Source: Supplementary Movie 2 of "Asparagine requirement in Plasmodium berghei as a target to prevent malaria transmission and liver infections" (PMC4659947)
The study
The authors delete the parasite's gene for asparagine synthetase, the enzyme that makes asparagine from aspartate, and compare knockout (PbASKO) with wild-type parasites through the life cycle in mice and Anopheles stephensi mosquitoes. In other experiments they also lower the host's blood asparagine with asparaginase.

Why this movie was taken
It belongs to the check of male gametocytes, the male sexual-stage parasites in blood. Blood from a PbASKO-infected mouse was diluted in exflagellation medium, used to test whether male gametocytes form and release motile gametes; the caption mentions no asparaginase. One panel, live, unstained bright field, 60x objective on a differential interference contrast microscope, 2 x 2 binning; no fluorescent marker. The methods give 300 time points at 20 ms intervals, about 6 s in all. No clock, label or scale bar is visible in the frames supplied.

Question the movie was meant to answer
What, if anything, do male gametocytes without asparagine synthetase do in this medium, judged by shape and movement?

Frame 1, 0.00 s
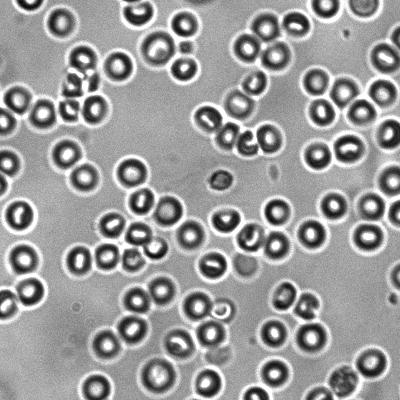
This is mouse blood carrying PbASKO parasites: mostly uninfected red cells, with a minority that would house asexual stages or male and female gametocytes. In *P. berghei*, cooling, raised pH and xanthurenic acid normally trigger the male through cGMP and calcium signalling. Over roughly 10-15 minutes it replicates its DNA to about eight genome copies, assembles axonemes in its cytoplasm, breaks out of its red cell and releases up to eight whip-like gametes. Their dynein-driven beating tugs on neighbouring red cells. The knockout cannot make asparagine from aspartate, so the test is whether asparagine from haemoglobin digestion or host plasma can support the proteins this burst of activity needs.

Most red cells are smooth discs with a thinned centre, so the blood is largely intact. The best candidate male is a compact dark body near the centre, about four fifths of a red cell wide, with striped contents and no red cell visible around it. A faint wavy thread runs from its edge into open medium, as an attached flagellum would; in other work beating flagella appear as wavy threads protruding from the round gametocyte body (PMC10309588). A few pale discs are probably haemoglobin-depleted ghosts, and the small oval bodies may be platelets. Two groups of tightly packed, deformed red cells could be exflagellation centres or simple adhesion. One still cannot show beating, so male activation remains open.

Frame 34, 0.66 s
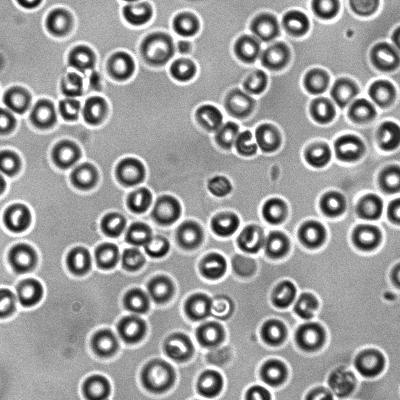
A male is exflagellating: the small dark body near the centre wriggles while flagella attached to it beat. It shifts about a fifth of a red cell's width in 0.66 s, but its path is about six times as long as that net shift, and each 20 ms step averages some five times that of ordinary red cells. The wavy thread stays on the same flank, runs up to the body's edge and changes its curve from moment to moment. On another flank, shorter curved threads flick in and out of view within one or two frames in the gap facing the nearest red cell.

That red cell is being knocked. It steps more than twice as far per frame as other red cells and is displaced by about an eighth of its diameter, away from the male. Dynein bending the axonemes explains such local, uneven force; Brownian jostling and flow should act alike on neighbours. The knockout has therefore built working axonemes without its own asparagine synthesis.

The packed group of deformed red cells is not a second centre on this evidence. Its creases shift slowly, and from frame to frame it moves no faster than ordinary red cells. Gamete release is not yet shown.

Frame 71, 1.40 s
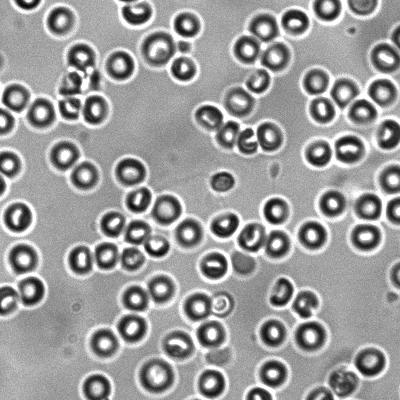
The male is at its most violent here, thrown from side to side by its flagella. Around 0.94-1.18 s it swings back and forth about every 0.16 s, each swing about a third of its width, and the last one carries it half its width in 0.08 s. Its outline stretches to about 1.3 times as long as wide as it swings. The long thread stays on its usual flank throughout. At about 1.30 s a long curved thread arcs through the gap between the male and the nearest red cell, then changes shape in the next frames. At least two flagella are therefore active while the body itself is held in place.

The nearest red cell moves with the male: it is pushed further away until about 1.1 s, then comes back as the male recoils. This links the force on the red cell to the male, probably through flagella lying in the gap.

The packed group still rearranges slowly at its creases. Elsewhere, one red cell of a touching pair tilts and narrows, but the pair moves no faster from frame to frame than ordinary red cells, so this is probably passive tumbling.

The knockout thus sustains strong flagellar beating, but separation of a free gamete is not shown.

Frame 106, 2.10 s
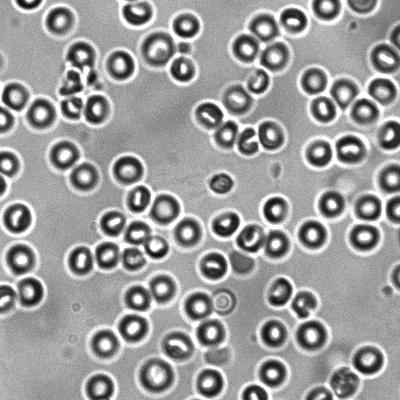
The male keeps beating without reaching a new stage: it still jerks back and forth while staying tethered to one spot, though less violently than in the previous interval. Each 20 ms step is about half as large as before, still more than three times that of ordinary red cells, and its excursions reach about a quarter of its width. The long thread remains on the same flank and reaches the body's edge. Around 1.8 s another wavy thread shows in the gap facing the nearest red cell, and small dark points come and go beside the male, probably stretches of flagellum seen end-on.

In the packed group the creases reshape slowly and the small dark fragment at its edge shrinks in outline, but the red cells stay together and nothing there jerks. The tilted red cell of the touching pair has widened again, which passive wobble explains.

Motility in the knockout is sustained over two seconds, which implies a continuing supply of ATP to dynein; in *P. berghei* males that supply comes mainly from glycolysis (PMC4150949). No gamete has visibly come free.

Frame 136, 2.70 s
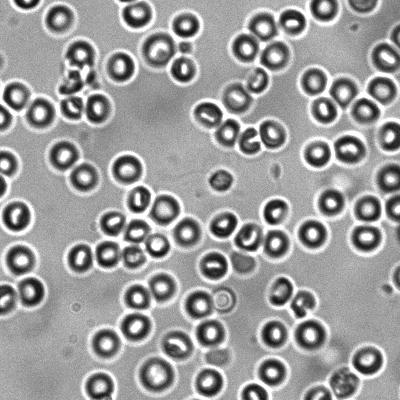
The male is still being worked by its flagella, as strongly as in the previous interval. Its net shift is only about a tenth of its width because the movements cancel out: it travels about four times as far as ordinary red cells and its excursions exceed a quarter of its width. Its outline switches between rounded and pointed and its striping rearranges, as a body flexing or turning on its axonemes would. The long thread stays attached along the same flank. Below it, a dark point with a short line trailing from it hovers close to the male for several tenths of a second, probably a second flagellum seen partly end-on.

One solitary red cell nearby tilts gradually. No thread is seen to reach it, so this is probably passive tumbling, and its smoothness contrasts with the male's jerks.

In the packed group the creases and dark fragment go on changing slowly while the red cells stay together; nothing there moves at the speed of a flagellar beat. No gamete visibly separates, so the knockout sustains motility here, but release remains unproven.

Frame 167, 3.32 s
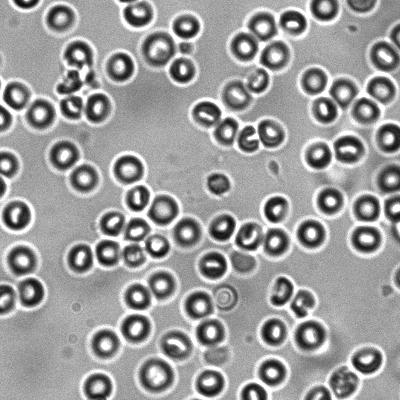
The male keeps wriggling, and its long flagellum now shows more of its length. Between 2.70 and 3.32 s the body travels about four times as far as ordinary red cells and ends about a fifth of its width away. From about 3.1 s the long thread is visible from the body's edge to a hooked far end, roughly two red-cell diameters away, about the length expected of a gamete (axonemes average 13.6 µm, PMC10719364). A second, shorter thread with a dark end lies beside it, nearer the red cells, and a third pair of points flickers on the body's opposite side. Fine threads also appear in the gap facing the nearest red cell. At least two flagella are therefore out at once.

The oval body nearby turns slightly and shows a teardrop outline with a short, thin tail. It is probably a platelet, since it is too short and broad for a male gamete.

The packed group stays together, with only small, slow changes at the creases. The knockout male is thus exflagellating with several flagella emerged, but no gamete has swum free.

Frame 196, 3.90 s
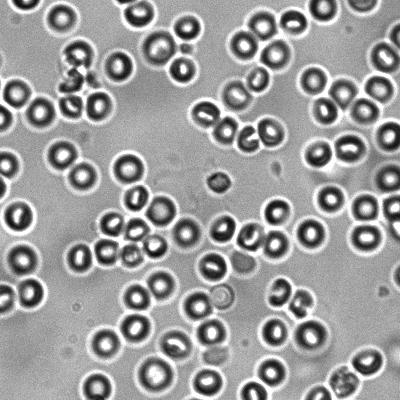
Two flagella can now be followed for many frames in succession while the male itself stays almost in place. From 3.32 to 3.90 s its net displacement is under a tenth of its width and its steps are the smallest so far, though still more than twice those of ordinary red cells. The long flagellum keeps its hooked far end and meets the body's edge; around 3.5-3.65 s a second, shorter one with a dark end curves in to the body on the flank nearer the red cells, bending more sharply over about 0.1 s. Finer threads sweep the gap beside the nearest red cell. This settles that the threads belong to the male rather than to drifting debris, since they persist and bend independently of the red cells around them.

The solitary red cell turns steadily from a tilted profile to a rounder disc, and a pale ghost also tilts. This gradual turning looks like passive tumbling. The packed group reshapes slightly and slowly at its creases.

The knockout therefore extends and beats flagella without asparagine synthetase; detachment of a gamete is not seen.

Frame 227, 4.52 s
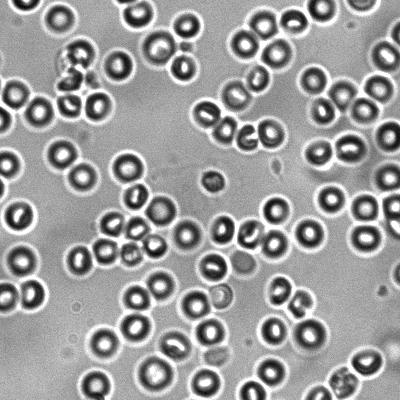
The male is displaced along the line of its long flagellum, as if pulled by it. From 3.90 to 4.52 s it moves about a quarter of its own width toward that flagellum's far end, mostly in the first 0.2 s, while most red cells move about a third as far or less. The hook at the far end has straightened, and the thread now runs from the male to a dark point at the edge of a red cell. The tip may be stuck there, so that bending would draw the body toward it, though adhesion is a guess. Nearer the male, one or more shorter flagella curl and uncurl within a few hundredths of a second in the space between it and the red cells.

The teardrop-shaped body stays in place, so it is not swimming.

In the packed group, a pale, rounded outline becomes clearer beside the outermost red cell, perhaps a ghost sliding out from behind it. The change is gradual and the red cells stay together, so no parasite is needed to explain it. Motility in the knockout continues, but no gamete visibly leaves.

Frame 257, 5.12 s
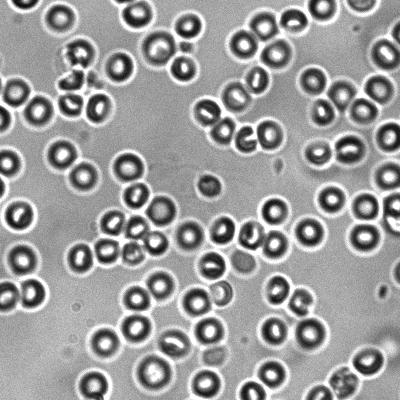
The male is shifted a second time, and flagella now extend from it in three directions. From 4.52 to 5.12 s it hardly travels at first, then ends about a quarter of its width away, with most of the step in the last 0.1 s. It moves toward the side where the long flagellum and a shorter one lie. The shorter one is seen around 5.0 s as a bent thread running from the body's edge toward the red cells. From about 4.75 s a further thread curves out on the opposite side. Since the body moves toward two of them, their combined bending probably pulls it; most red cells shift much less, so shared flow is a poor explanation.

The body's outline becomes rounder and its striping less distinct, as a body turning would look.

In the packed group, the pale outline fades and is almost gone by 5.12 s, so it is probably a thin ghost or membrane moving through focus. The red cell beside the crease flattens slowly, and small tilts elsewhere look passive.

Beating in the knockout continues; a free gamete is still not seen.

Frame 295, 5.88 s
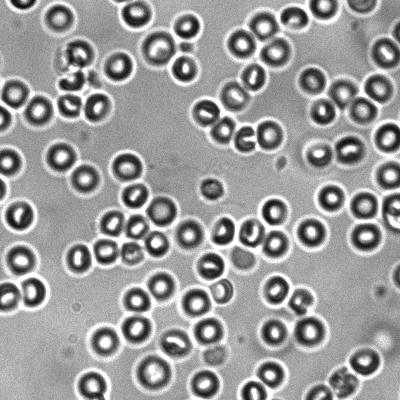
The male rocks on flagella that remain attached to it. Between 5.12 and 5.88 s it jitters from side to side and ends about a fifth of its width away, back from the long flagellum's side. Its steps are now about half what they were in the first second, though still over twice those of ordinary red cells. Near the body the long flagellum moves in the same direction at the same moments as the body does, as expected if the two are joined. Around 5.2-5.4 s another flagellum bends sharply in the gap beside the nearest red cells, and by 5.88 s a curved thread lies on a different flank.

The teardrop-shaped body also turns and shifts a few tenths of its own width, which is passive jostling of a small, loose body.

In the packed group, the pale outline returns by about 5.62 s and persists, while the creases reshape slowly. A ghost sliding beside its neighbour fits better than trapped axonemes, since nothing there jerks.

Over about six seconds, then, a PbASKO male exflagellates without making its own asparagine, probably using asparagine from haemoglobin or host plasma. Gamete release, normal efficiency and fertility are not shown here.

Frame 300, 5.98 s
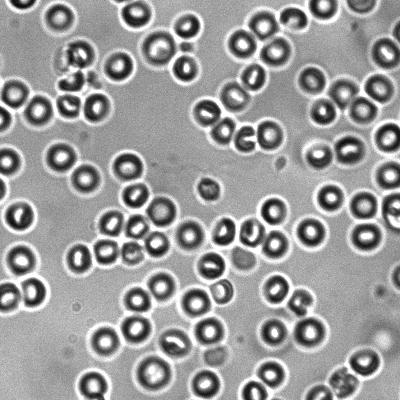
The male is still beating as the recording ends. In these last 0.1 s it slides fairly steadily in one direction by about a seventh of its width, some four times as far as the red cells around it. Its outline narrows and its internal striping rearranges, consistent with the body flexing or turning. One short movement without a reversal would be weak evidence alone, but the long flagellum is still in place, running in a gentle wave from the body's edge to the dark point beside a red cell.

The teardrop-shaped body moves only slightly and looks rounder, probably from tilting. The packed group hardly changes: its red cells stay together and the pale outline persists.

The male thus ends the movie as it began, exflagellating with flagella attached, and no free gamete has been resolved.

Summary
One *P. berghei* male exflagellates near the centre of the field throughout the movie. Dynein bends axonemes built in its cytoplasm, and the emerging flagella, still attached, shake the compact body they come from. One long flagellum is visible from 0.00 s to the end on the same flank, a little over two red-cell diameters long when its hooked end shows (3.1-3.9 s). A shorter one curves in to the body around 3.5-3.65 s, and by about 5.0 s threads extend on three sides. The body swings hardest around 0.94-1.18 s, up to half its width in 0.08 s, then steps toward the long flagellum at 3.90-4.10 s and near 5.1 s. Its average step roughly halves over six seconds, while red cells keep the same background jitter. The nearest red cell is knocked early on and ends about 0.4 of its diameter away from its start. The packed group of deformed red cells only rearranges slowly, so it is probably adhering cells with a ghost sliding among them, not an exflagellation centre. No red cell encloses the male, so it has probably already broken out.

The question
Yes, for reaching exflagellation. A PbASKO male in this medium forms motile flagella, so asparagine synthetase is dispensable for activation, axoneme assembly and beating. The best evidence is the swinging body (0.94-1.18 s), the two flagella followed through consecutive frames (3.42-3.64 s), and the long flagellum's base moving in step with the body from about 4 s. The male resembles the one in the paper's wild-type movie: a compact body of similar size, with attached threads and similar early steps. In the paper's movie of asparaginase-treated knockout blood no cell wriggles like this, and the authors' caption reports no exflagellation there. Together these suggest that host asparagine supports the knockout male, although this movie alone does not test the source. No gamete swims free, so complete release is not shown. One male cannot give frequency, vigour or fertility.

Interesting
The male's shaking declines over six seconds although its flagella persist. They may be tiring, shedding, or becoming held: the long one's far end rests beside a red cell from about 4 s and could be stuck there. Confidence is low, from one cell. Following many males of both genotypes from activation to release would test it.

The body is pulled about, yet no gamete leaves. Gametes may need to overcome attachment at their base, and a stuck tip could help by giving them something to pull against. Confidence is low. Labelled axonemes and plasma membrane, imaged faster than 50 frames per second, would show where each flagellum is held.

A pale cell containing an inner ring (2.10-3.32 s) appears as a denser, striped oval by 5.12 s. It may be a ghost turning on its side, or a leaky cell holding a vesicle or parasite. Turning is more likely, with low confidence about its contents. A DNA dye and a haemoglobin absorption image would separate these.

